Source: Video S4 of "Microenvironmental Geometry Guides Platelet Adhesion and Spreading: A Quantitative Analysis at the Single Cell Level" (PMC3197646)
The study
The authors stamp micro- and nanoscale patterns of fluorescent collagen or fibrinogen onto glass, block the remaining glass with bovine serum albumin (BSA), add platelets isolated from healthy adult blood, and examine how single platelets behave on patterns of different geometry.

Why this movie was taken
It is one of the time-lapse recordings made to watch live platelets as they meet a microstamped protein surface and its boundaries. Platelets are red (CellMask, a constitutively fluorescent membrane dye). The stamped protein is green (either collagen-FITC or fibrinogen-Alexa 488; the caption does not say which). Non-patterned, BSA-blocked glass appears dark. No drug or genetic treatment is mentioned. Single panel, fluorescence time-lapse; stated elapsed time 3 min 10 s. No clock or scale bar is visible in the first and last frames, and the frame interval is not given.

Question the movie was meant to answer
How do the shape, extensions and position of each platelet change over time on this surface, and do they differ between green areas, dark areas and the borders between them?

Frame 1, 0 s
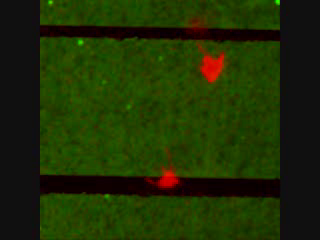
Human platelets, anucleate cell fragments a few micrometres across, are beginning to spread on a surface where ligand is plentiful in broad fields and absent from narrow BSA-blocked stripes. If the stamped protein is fibrinogen, platelets grip it mainly through integrin αIIbβ3; if collagen, through GPVI and α2β1. From other work, this binding signals through Src-family kinases, Syk and calcium to rebuild actin: the disc rounds up, extends filopodia, then fills between them with lamellipodia, drawing on internal membrane stores. The experiment asks whether a platelet confines that spreading to ligand or carries it onto bare BSA.

CellMask shows two platelets already activated but not fully spread. One lies on the protein, its compact, tapered body bearing two projections that point toward the narrower stripe, the longer one ending near the border. The other has its body mostly on the wider stripe, at its edge, with a little over a third of its footprint on ligand, yet sends a long, thin filopodium onto the protein and a shorter extension along the BSA. It may be anchored chiefly by the part touching ligand, though one frame cannot show adhesion. A third, faint and blurred platelet, centred over the protein just beyond the narrower stripe, is probably still above the focal plane, not yet settled.

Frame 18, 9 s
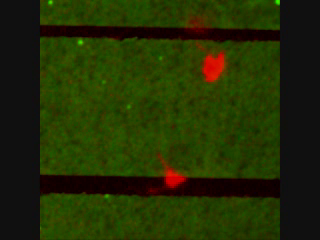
The platelet at the wider stripe is still exploring rather than firmly held. Its body shifts a little along the border and changes from rounded to triangular, with a new point running along the BSA edge. Its filopodium stays over the protein, but the tip swings sideways as the base moves the other way, and the extension on BSA ends up deeper in the stripe. Moving tips weaken my suggestion that this filopodium anchors the cell; any grip is probably nearer its base. Actin remodelling could produce the new point, while loose extensions may simply swing as the body turns. The shift falls between two successive recorded images, so its speed cannot be read.

On continuous ligand, the other platelet barely moves but partly fills the notch between its projections, as an early lamellipodium would. Its longer filopodium looks fainter, either thinning or lifting out of focus. The third platelet remains blurred, with no sign of settling.

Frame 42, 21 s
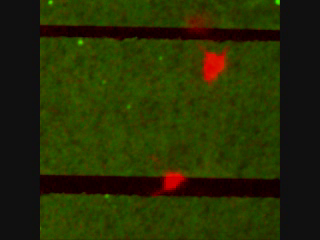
The platelet at the wider stripe is shifting its reach from one protein field toward the other. Its filopodium over the first field fades, most strongly near its base, while the faint tip drifts sideways with little shortening. That fits thinning or lifting out of focus better than simple withdrawal, and weakens my idea of a firm grip near the base. The body loses its point on that side. Its BSA-side extension first lies closer to the body, then swings across the stripe to end at or near the far protein border. This is probably a loosely attached process sampling the surface, and contact with ligand there is not yet shown.

The platelet on continuous protein stays in place while its outline becomes more angular: the notch fills further, the shorter projection sharpens, and a small point appears at the opposite end. Actin-driven filopodia with membrane spreading between them would explain this. Its longer filopodium is clearer near its base again, so the earlier fading was probably focus. The third platelet remains blurred and unsettled.

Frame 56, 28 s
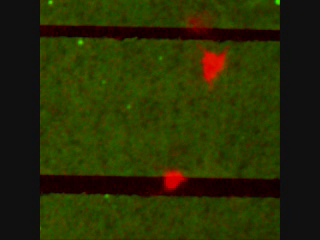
The platelet at the wider stripe keeps its reach across the BSA, but only as a much fainter process. The extension that had approached the far protein border stays on the same line and still ends near that border, with its signal well down, while the body becomes more compact and holds its original edge. A thinning or partly withdrawn process would dim like this, but so would one lifting out of focus, and the out-of-focus membrane-dye haze is rising over the same seconds. Neither firm contact with the far field nor its loss can therefore be read here. The faint filopodium tip over the first field is also no longer clear where it was, which the same haze could explain.

The platelet on continuous protein extends the small point at its far end into a short filopodium, while its body stays in place. Local actin polymerisation probably pushes it out over ligand. The notch between the two older projections looks deeper again, so the earlier filling was not steady lamellipodial spreading. The third platelet is still blurred and unsettled.

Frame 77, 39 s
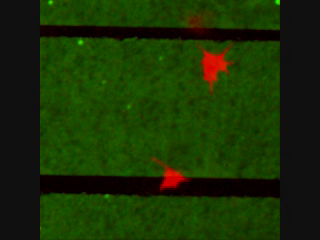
The platelet on continuous protein is now clearly in the filopodial stage. Its body holds its place while two new points appear along a previously smooth side, and the older projections and far-end filopodium look longer and sharper. This is probably actin bundles pushing membrane out in several directions over ligand, with little sheet-like filling between them yet.

The platelet at the wider stripe gives up its reach across the BSA. A blurred process still ends near the far protein border early in the interval, then in one step is replaced by a short corner that stops well short of it, so the far field gave no lasting grip. The body still straddles its original border but is now angular, with a straight filopodium over the first protein field and a point along the border. That filopodium could be regrown or the old one back in focus.

The sharpening of both platelets coincides with one step in which focus improves and the haze falls by about half, so growth cannot be timed or fully separated from clearer imaging. The third platelet stays blurred, supporting a position above the surface.

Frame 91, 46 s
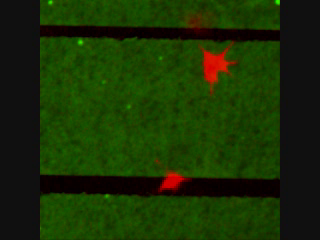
The border platelet still has no lasting grip through its filopodium on the protein. That process pivots about its base, dipping toward the border and then swinging back to a steeper angle, where only its tip and a faint trace of shaft remain. A tip bound firmly to ligand should hold still, so this one is probably free or only briefly attached. The shaft may be thinning or arching out of focus, and passive motion could swing it without actin growth. Meanwhile the body narrows and sits slightly more over the BSA, with its corner there drawn out, yet it keeps touching the border, where any anchorage probably lies.

The platelet on continuous protein keeps its body in place while its filopodia sharpen and modestly lengthen, one now reaching close to the narrower stripe's edge. The membrane between them stays concave, which fits continued actin-bundle extension without lamellipodial filling. Unlike the border platelet's filopodium, these hold their directions, suggesting attachment to ligand. The third platelet remains blurred and unsettled.

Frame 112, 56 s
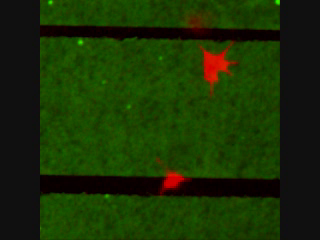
The border platelet is reaching across the BSA again, this time by drawing its corner out into a thin process whose tip arrives at or just short of the far protein border. The tip advances over successive images along nearly the same line, while the membrane beside it narrows. This looks more like actin-driven extension than the sideways sweep seen at 21 s, although tension in a stretched corner could also thin it. The bare stripe evidently does not stop a process from crossing, but a grip on the far ligand would have to show as a tip that stays put.

Its filopodium over the first field moves only slightly, and its shaft is a little clearer near the base. That steadiness slightly weakens my view that the tip is free, though the interval is short.

The platelet on continuous protein keeps its body and filopodial directions, with its far-end filopodium slightly longer and still no lamellipodial filling. The third remains blurred.

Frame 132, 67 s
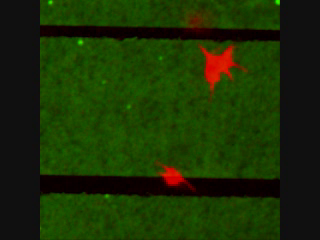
The border platelet has lost its reach across the BSA and drawn back toward the first protein field. The process that had touched or neared the far border is gone, so it made no lasting grip there. Its body sits further onto ligand, with the share of its footprint there rising from about 30 to 54%, and the filopodium on that field is thicker and shorter, with its tip almost where it was. A held tip with the body moving toward it fits an attached filopodium under actomyosin tension, which strengthens the case for a grip on this side. A second, short process appears beside it, just inside the border. Meanwhile the point along the border now slants into the BSA, longer but short of the far side. This could be new growth or an old process swung by a turning body.

The platelet on continuous protein makes its first clear move toward sheet-like spreading: its area grows by about a third in one step. It broadens at the bases of its projections, most in one of the two that point toward the narrower stripe, probably early membrane spreading between actin bundles. A faint new filopodium lies in the notch between those two. Its side filopodium lengthens and tilts away from that stripe, so my 46 s remark that these filopodia hold their directions does not apply to all of them. Both platelets changed between two successive recorded images, within about 5 s. The third remains blurred.

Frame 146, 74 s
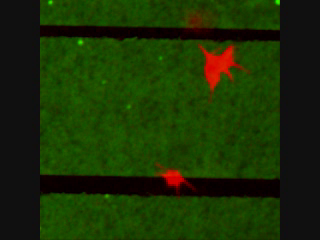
The border platelet is sampling the BSA in two directions at once. A new thin process crosses the stripe by the shortest route, its tip reaching the far protein border and perhaps just over it, while the older slanted one keeps its direction and looks slightly thinner. The new process appears whole between two successive recorded images. That could be rapid actin-driven growth or a process swinging into focus, and a single image cannot show whether its tip is gripping.

Its body has slipped back slightly toward the BSA, so the move onto ligand noted at 67 s was not sustained. The filopodium over the first field is thin again, but its tip shifts less than the adjoining body edge. This fits a tether being drawn out, though it does not prove adhesion.

The platelet on continuous protein stays put. Its far end now tapers smoothly into its filopodium, probably through local membrane filling, and its side filopodium lengthens slightly. The third platelet remains blurred.

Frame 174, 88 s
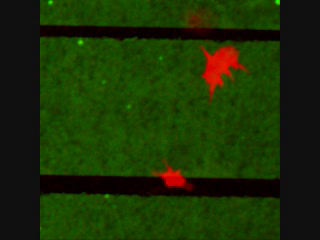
The platelet on continuous protein is now moving from filopodia toward sheet-like spreading. One of the two projections facing the narrower stripe broadens first, then rounds into a wide lobe that fills much of the notch, while the body stays in place. A lamellipodium is the likely cause: in other work, platelets lacking Rac1 or Arp2/3, which drive branched actin, form no lamellipodia [PMC10886774]. The lobe remains on ligand, short of the BSA. Spreading is local, because the far end also gains a blunt new projection and later a small point on its opposite flank.

The border platelet loses its reach over the BSA again, after one more try. The direct process first shortens and swings toward the slanted one; a faint process then touches or nears the far protein border once more, and both are gone or blunted by the end, so neither secured the far field. Such swinging and brief contact fits the filopodial tapping seen before lamellipodia on collagen IV and fibrinogen in other work [PMC7281675]. Its filopodium on the first field swings steeper and its tip shifts sideways, which weakens my 74 s tether reading. A short process just inside that field is clearer, and the body still straddles the border. The third platelet remains blurred.

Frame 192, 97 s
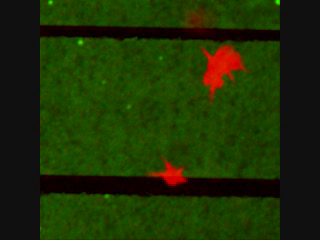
The border platelet is shifting from bare BSA to ligand and beginning to fill membrane there. Its slanted process over the stripe first thins, then withdraws to a blunt corner, while the process just inside the first field lengthens steadily along the border. The older filopodium there thickens at its base and reaches slightly farther, and a third point sharpens on the opposite flank. Its footprint over protein grows by about three quarters, from roughly 40 to 64% of the whole, and its footprint over BSA shrinks by about a quarter. Ligand-bound integrins or collagen receptors probably stabilise actin on this side, while unsupported processes over BSA collapse. However, the similar move at 67 s reversed, so a lasting grip is not yet shown.

The platelet on continuous protein keeps spreading as a sheet: its lobe widens into the base of the neighbouring side projection, and its far end becomes rounder as small points merge into the margin. This supports lamellipodial filling between filopodia. Both spreading regions remain on ligand. The third platelet remains blurred in its place, while a fourth blurred body, probably another platelet, appears over the far protein field in one recorded image and is gone in the next, as expected of a cell drifting past without sticking.

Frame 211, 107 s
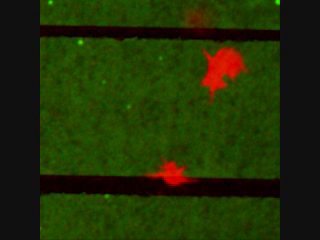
The platelet on continuous protein is turning filopodia into spread membrane. Its lobe rounds outward and takes in the neighbouring side projection, which first shortens and then becomes a broad corner of the margin, leaving a narrow pocket where the open notch had been. The far end also widens at the base of its filopodium, which no longer lengthens. Branched actin pushing membrane out between attached bundles probably drives this, and all of it lies over ligand. The lobe's edge facing the narrower stripe draws back slightly, so the margin is not advancing everywhere.

The border platelet also fills in on its ligand side: the base of its process along the border widens into a wedge, and its body there becomes blunter as the steep filopodium thins to a faint tip. This may be early sheet-like spreading. Yet a new thin process appears on the BSA, running along the stripe, and then holds. The 97 s shift toward ligand was therefore not exclusive, since this platelet still probes bare surface. The third platelet remains blurred.

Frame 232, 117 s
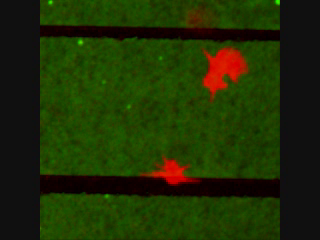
The border platelet extends its filopodia on ligand while the membrane between them keeps filling, which supports the sheet-like spreading suggested at 107 s. Its process along the border lengthens, the steep filopodium becomes clearer, points on both flanks sharpen, and the body edge between them advances farther onto protein. The filled part of its footprint on ligand grows by about a fifth, more than its thin processes do. Actin bundles probably drive the points and branched actin the filling, possibly stabilised by ligand-bound receptors. The process on BSA also lengthens along the stripe, so extension is not confined to ligand, but its footprint over BSA does not grow. Unlike the earlier swinging, these processes keep their directions from one recorded image to the next, which fits attachment but is too brief to prove it.

The platelet on continuous protein keeps filling in as a sheet. Its lobe rounds outward and absorbs more of the former side projection, while the membrane on either side of the pocket draws closer, narrowing its mouth. The far-end filopodium shortens slightly at most, consistent with growth now favouring the lamellipodium. The third platelet remains blurred.

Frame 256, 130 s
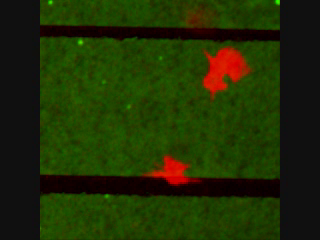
The border platelet continues to fill in between its filopodia over ligand. The steep filopodium first widens at its base, then becomes a broad, blunt corner reaching about as far as its old tip, while the body edge between it and the opposite flank point moves outward and straightens. The filled footprint on ligand grows by about another fifth, at much the same pace as before. This is probably a small lamellipodium, with branched actin pushing membrane out along an existing bundle. The small flank point near the border process fades slightly. Over BSA, the body margin and thin process barely change, so membrane filling is confined to the ligand side.

The platelet on continuous protein largely holds its spread shape and its pocket stays open. Its lobe pushes a broad point outward where the side projection was absorbed, as the adjoining margin flattens, so growth there is local rather than uniform. Its far-end filopodium shortens slightly. The third platelet remains blurred.

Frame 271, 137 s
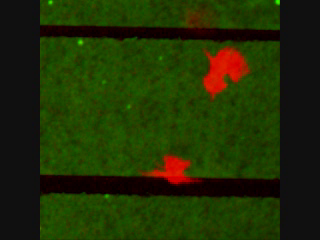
The border platelet is still spreading as a sheet over ligand while thinning over BSA. Its blunt corner on the protein widens stepwise toward the opposite flank. That flank's sharp point then becomes a broad corner, giving the ligand side a wider front. This supports the small lamellipodium proposed at 130 s, probably branched actin filling between older bundles held by ligand-bound receptors. Over BSA, the body margin narrows and draws back slightly, tapering into the thin process, which persists and may be a little longer. Bare surface thus still permits a filopodium but shows no sheet-like filling. Actomyosin tension could be pulling the unsupported margin toward the gripped side.

The platelet on continuous protein mainly smooths its outline. Small corners at its far end round off, leaving a cone around the shortened filopodium, and the lobe's outward point becomes blunter, so that local advance was not sustained. Its pocket stays open, its mouth no longer closing. The third platelet remains blurred.

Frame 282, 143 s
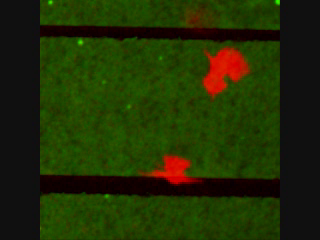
The border platelet is evening out the small sheet on its ligand side. Its two blunt corners barely advance, but the shallow dip between them fills, turning the leading edge from slightly concave to nearly straight. This fits branched actin pushing membrane out between two corners already held by ligand-bound receptors, and extends the lamellipodial filling noted at 130–137 s, although the whole footprint on ligand hardly grows in this step. The process along the border is no longer than before; its faint tip bends slightly away from the border, so it is probably not held firmly at its end.

Over BSA, the thin process persists and the body margin stays where it was. The withdrawal there at 137 s has therefore paused, giving no further sign of tension pulling this side in. Bare surface still gains no sheet.

The platelet on continuous protein essentially holds its spread shape, with its pocket open and its short far-end filopodium still present. Its spreading has probably slowed, although the interval is too brief to call it finished. The third platelet remains blurred.

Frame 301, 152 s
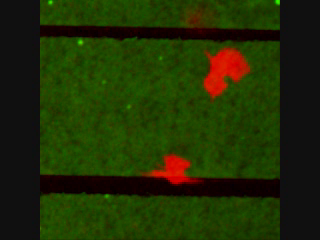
The border platelet's small sheet on ligand is still remodelling, but now advances only locally. The nearly straight front seen at 143 s pushes out slightly between its two corners into a low, convex peak, while those corners hold their places. Branched actin is probably still pushing membrane outward there, with ligand-bound receptors holding the flanks. The process along the border ends slightly shorter and fainter at its tip; slight withdrawal or a tip leaving focus could explain it. Over BSA, the thin process and body margin persist without sheet-like filling.

The platelet on continuous protein keeps its position and open pocket. Its far end becomes rounder as the margin fills in around the base of the short filopodium, consistent with slow lamellipodial filling over ligand. Spreading has therefore slowed but not stopped. The third platelet remains blurred.

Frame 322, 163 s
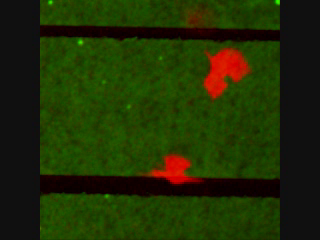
Both platelets are now refining sheets they have already spread on ligand rather than gaining much new ground. In the platelet on continuous protein, the membrane at the far end fills in around the base of its short filopodium, turning a rounded end with a thin spike into a tapered cone with only a small tip left. The tip itself barely advances, so this is probably branched actin widening the membrane along an existing bundle, perhaps with slight filopodial withdrawal. Its body and open pocket stay as they were.

The border platelet's low peak on ligand smooths into a more evenly rounded front as the slope toward one corner fills slightly, so the local push seen at 152 s has not continued as a point. Over BSA, its margin and thin process hold without sheet-like filling. That stability argues against continued withdrawal there, but does not show adhesion to BSA. The third platelet remains blurred.

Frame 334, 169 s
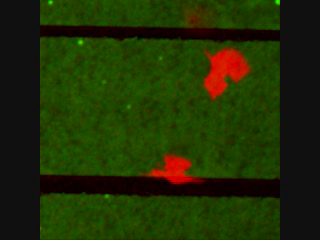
The border platelet's small sheet on ligand is exchanging ground rather than gaining or losing it. The rounded front seen at 163 s sinks slightly on the side toward the far flank, leaving an almost straight edge that slopes between its two corners, while the far-flank corner pokes out a little and the other holds its place. The filled footprint on ligand stays about the same, so this is a local exchange, not a general withdrawal. Branched actin in the dip has probably fallen behind retrograde flow or actomyosin tension between better anchored corners. The change appears in a single recorded image, so whether it lasts cannot be read here. It makes the smoothing described at 163 s look like a passing state rather than consolidation. Over BSA, the thin process and body margin stay essentially unchanged, still without a sheet.

The platelet on continuous protein keeps its position, open pocket and short far-end tip. Its margin beside that tip only smooths slightly, consistent with spreading that has nearly levelled off. The third platelet remains blurred.

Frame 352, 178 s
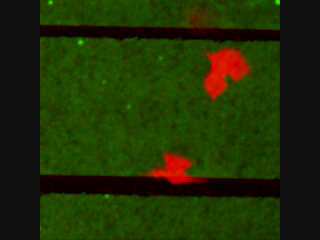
Both platelets are still gaining a little ground on ligand while their outlines turn more angular. The border platelet's front stays nearly straight, without regaining the rounded shape of 163 s, but both ends of it advance slightly: the corner nearer the border process pushes outward first, then the corner at the far flank sharpens and pokes farther onto protein. Its filled footprint there grows by about 4%. Local branched-actin growth at corners held by ligand-bound receptors would do this, perhaps with actomyosin drawing the edge between them taut. Its margin and thin process over BSA persist, still without a sheet.

The platelet on continuous protein fills the narrow gap between its lobe and the remaining filopodium facing the narrower stripe, so that a thin spike becomes a wedge. This is probably branched actin widening along an existing bundle, as the tip hardly advances. Elsewhere the lobe's outer curve flattens slightly beside a sharper corner, so filling and tightening coexist. Its pocket stays open, and the third platelet remains blurred.

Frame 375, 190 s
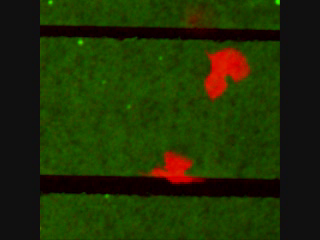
The border platelet is still gaining a little ground on ligand. The front corner nearer its border process pushes slightly farther onto protein and then holds, while the far-flank corner barely moves, so the front slopes more steeply, and its border process has thickened at the base into a short lobe. Local branched-actin growth probably drives this. Over BSA, the thin process is a little thicker at its base, but the margin gains no sheet.

The platelet on continuous protein rounds the flattened outer curve of its lobe and softens the corner beside it. This weakens the case for sustained tension there and fits a margin fluctuating around a nearly settled size. Its pocket stays open. The third platelet remains blurred, with no sign of spreading, though it has stayed close to one place for over three minutes, so it may be loosely held rather than drifting.

Over the movie, both settled platelets probed with filopodia before filling sheets over ligand. The border platelet's footprint on protein grew about sixfold while its footprint over BSA hardly changed, and its repeated reaches across bare BSA made no lasting bridge, consistent with ligand-bound receptors supporting spreading. One border cell cannot show how general that is.

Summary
Platelets bind surface ligand through receptors (αIIbβ3 for fibrinogen; GPVI and α2β1 for collagen), which in other work signal to actin, producing filopodia and then lamellipodia. Here the platelet on continuous protein radiated clear filopodia by 39–46 s. Its area jumped by about a third at 67 s as one projection broadened, and that projection rounded into a lobe by 88 s. In the kymograph, membrane advances first toward the narrower stripe, then the opposite way, and levels off near 120 s; filled area then rises only about 8% more. Its body stayed in place and the later changes were mostly smoothing.

The border platelet began mostly over BSA and spent the first 90 s or so swinging and replacing processes, reaching or nearing the far protein border at about 21–35, 56–65 and 74–85 s without keeping any of those reaches. From about 90 s membrane filled steadily over the first protein field: its footprint there rose about fourfold by 137 s, then grew slowly with a fluctuating front. Its footprint over BSA hardly changed overall and kept a thin process. Ligand-bound receptors probably stabilised the spreading. A third platelet stayed blurred near one place and never visibly spread; a fourth blurred body passed by near 90–95 s.

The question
The movie answers this partly. Shape and extensions differ by surface. On continuous protein, the platelet held its position and went from filopodia (46 s) to a broad sheet (97 and 143 s) that stayed on ligand. At the border, the other platelet extended over both surfaces but filled a sheet only over protein (97–143, 190 s), so the share of its footprint on ligand rose from about 22% (46 s) to 77% (190 s), mainly by growth on ligand. Over BSA it made thin processes and gained no sheet. Two other recordings of this study agree: filopodia sway over bare glass, but sheets fill on protein and stop near its edge. No settled platelet here lay wholly on BSA, the continuous-field platelet never crossed its stripe, and each condition has one cell, so cause and generality remain unproven.

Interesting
1. The platelet on continuous protein keeps a narrow pocket open from 117 to 190 s, although the protein signal there, before the cell spread around it, matched its surroundings. A platelet in another recording of the study also keeps a notch in its sheet. An actomyosin-tensed edge could resist filling. The pocket is clear; its cause is a guess. Test with labelled actin and myosin, plus blebbistatin.

2. The border platelet ends with processes lying along the stripe edge, one on ligand and one on BSA (143, 190 s). The boundary may guide extension, or the processes may have been laid there by chance. Confidence is low with one cell. Test by measuring process angles at many borders, and with interference reflection microscopy to see whether the BSA process adheres.

3. The lobe grows from existing projections and absorbs the side filopodium (88–117 s), and a border-cell filopodium widens into a corner of its sheet (117–130 s), so filopodia may seed where sheets form. In other work, filopodia tap the surface repeatedly before lamellipodia follow [PMC7281675]. The sequence is well supported; causation is not. Test by imaging actin and integrins at higher speed, and by inhibiting Arp2/3 or formins.

